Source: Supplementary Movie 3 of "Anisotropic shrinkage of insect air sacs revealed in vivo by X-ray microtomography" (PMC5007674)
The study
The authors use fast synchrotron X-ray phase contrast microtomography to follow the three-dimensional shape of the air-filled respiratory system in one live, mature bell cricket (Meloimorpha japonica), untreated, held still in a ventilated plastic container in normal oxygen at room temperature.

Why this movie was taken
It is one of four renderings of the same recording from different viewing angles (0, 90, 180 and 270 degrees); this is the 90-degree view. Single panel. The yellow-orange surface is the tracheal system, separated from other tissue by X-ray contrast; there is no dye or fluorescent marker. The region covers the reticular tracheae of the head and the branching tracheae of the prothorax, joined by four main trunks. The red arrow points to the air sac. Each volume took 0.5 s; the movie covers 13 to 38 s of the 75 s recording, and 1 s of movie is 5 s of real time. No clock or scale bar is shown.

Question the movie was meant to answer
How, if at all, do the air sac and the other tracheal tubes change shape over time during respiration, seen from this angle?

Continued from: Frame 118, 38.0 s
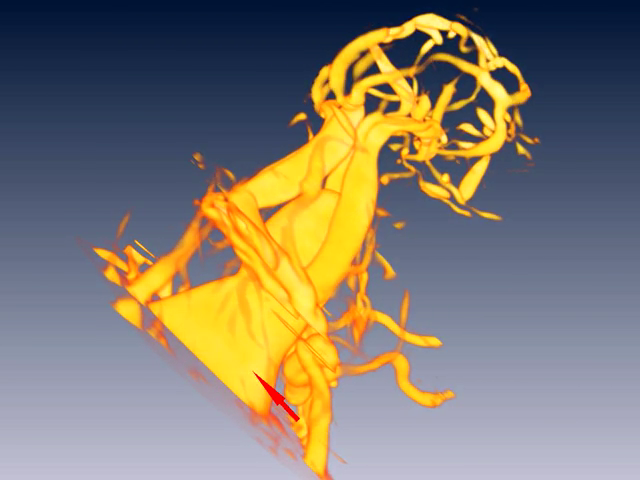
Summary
The cricket carries air directly to its tissues: four neck trunks join the branching prothoracic tracheae to the looping tracheae of the head. The air sac between them is the part that moves. Its front lobe is the chamber between the neck trunks; its rear lobe is the broad arrowed part, and the two join beneath a folded trachea that crosses the trunk bases.

The front lobe is squeezed three times, at about 13.9, 25.2 to 26.0 and 36.1 to 36.7 s, roughly 11 s apart. Each pulse hollows its exposed wall for about 1 to 2 s and then recovers, probably by elastic recoil; the second is shallower from this side. The waist of the rear lobe narrows and refills more slowly. It is narrow at about 17.5 to 19.8, 26.2 to 29.0 and 34.4 to 35.9 s, a cycle of about 8.5 s. During each front pulse the rear lobe bows outward, as if air were pushed back into it. The strokes are shallow, moving the rear wall by only a few per cent of the sac's breadth here. The trunks and head loops keep their calibre throughout, so the tubes serve as open conduits. In moth pupae too, air sacs compress and refill with abdominal movement (PMC3061581). Gas flow, spiracles, muscles and haemolymph pressure are not visible here.

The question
Yes: the air sac changes shape repeatedly, while the other tracheal tubes stay nearly static. From this angle the front lobe shows brief pulses, and the dorsal wall of the rear lobe's waist shows a slow, smooth narrowing and widening. The front pulses also appear from 0 degrees and the waist cycle from 270 degrees, so neither depends on this viewpoint. In the rendering of the isolated sac, both continue through the 75 s recording: pulses 11 to 14 s apart, and a waist cycle of about 8.7 s on average.

Three events of each kind in 25 s give only an approximate period. Each volume averages 0.5 s, so the peak of a pulse may be missed, and the sac's cut rear end leaves its full volume unknown. Tiny shifts of the head tracheae alternate between volumes and are probably a scan effect.

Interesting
1. One sac shows two rhythms, near 11 s in front and 8.5 s behind. Separate muscles, or one pressure acting on walls of different stiffness, could cause this. I am confident of the two timings in this animal and unsure of the cause. Recording muscle activity and haemolymph pressure during tomography, and sectioning the wall, would test it.

2. The rear lobe swells whenever the front is squeezed. This suggests that air is shunted backward, and argues against a uniform pressure rise as the cause of the front pulses. The opposite movements are clear; the airflow is a guess. Measuring each lobe's volume over time, with the spiracles watched, would show whether the gains and losses balance.

3. The trachea crossing the trunk bases is deeply folded but does not visibly join either rhythm. It may be a collapsible reserve, or be flattened by muscle. The folding is clear, its function speculative. Imaging during exercise or low oxygen would show whether it opens, and electron microscopy would show its taenidia.

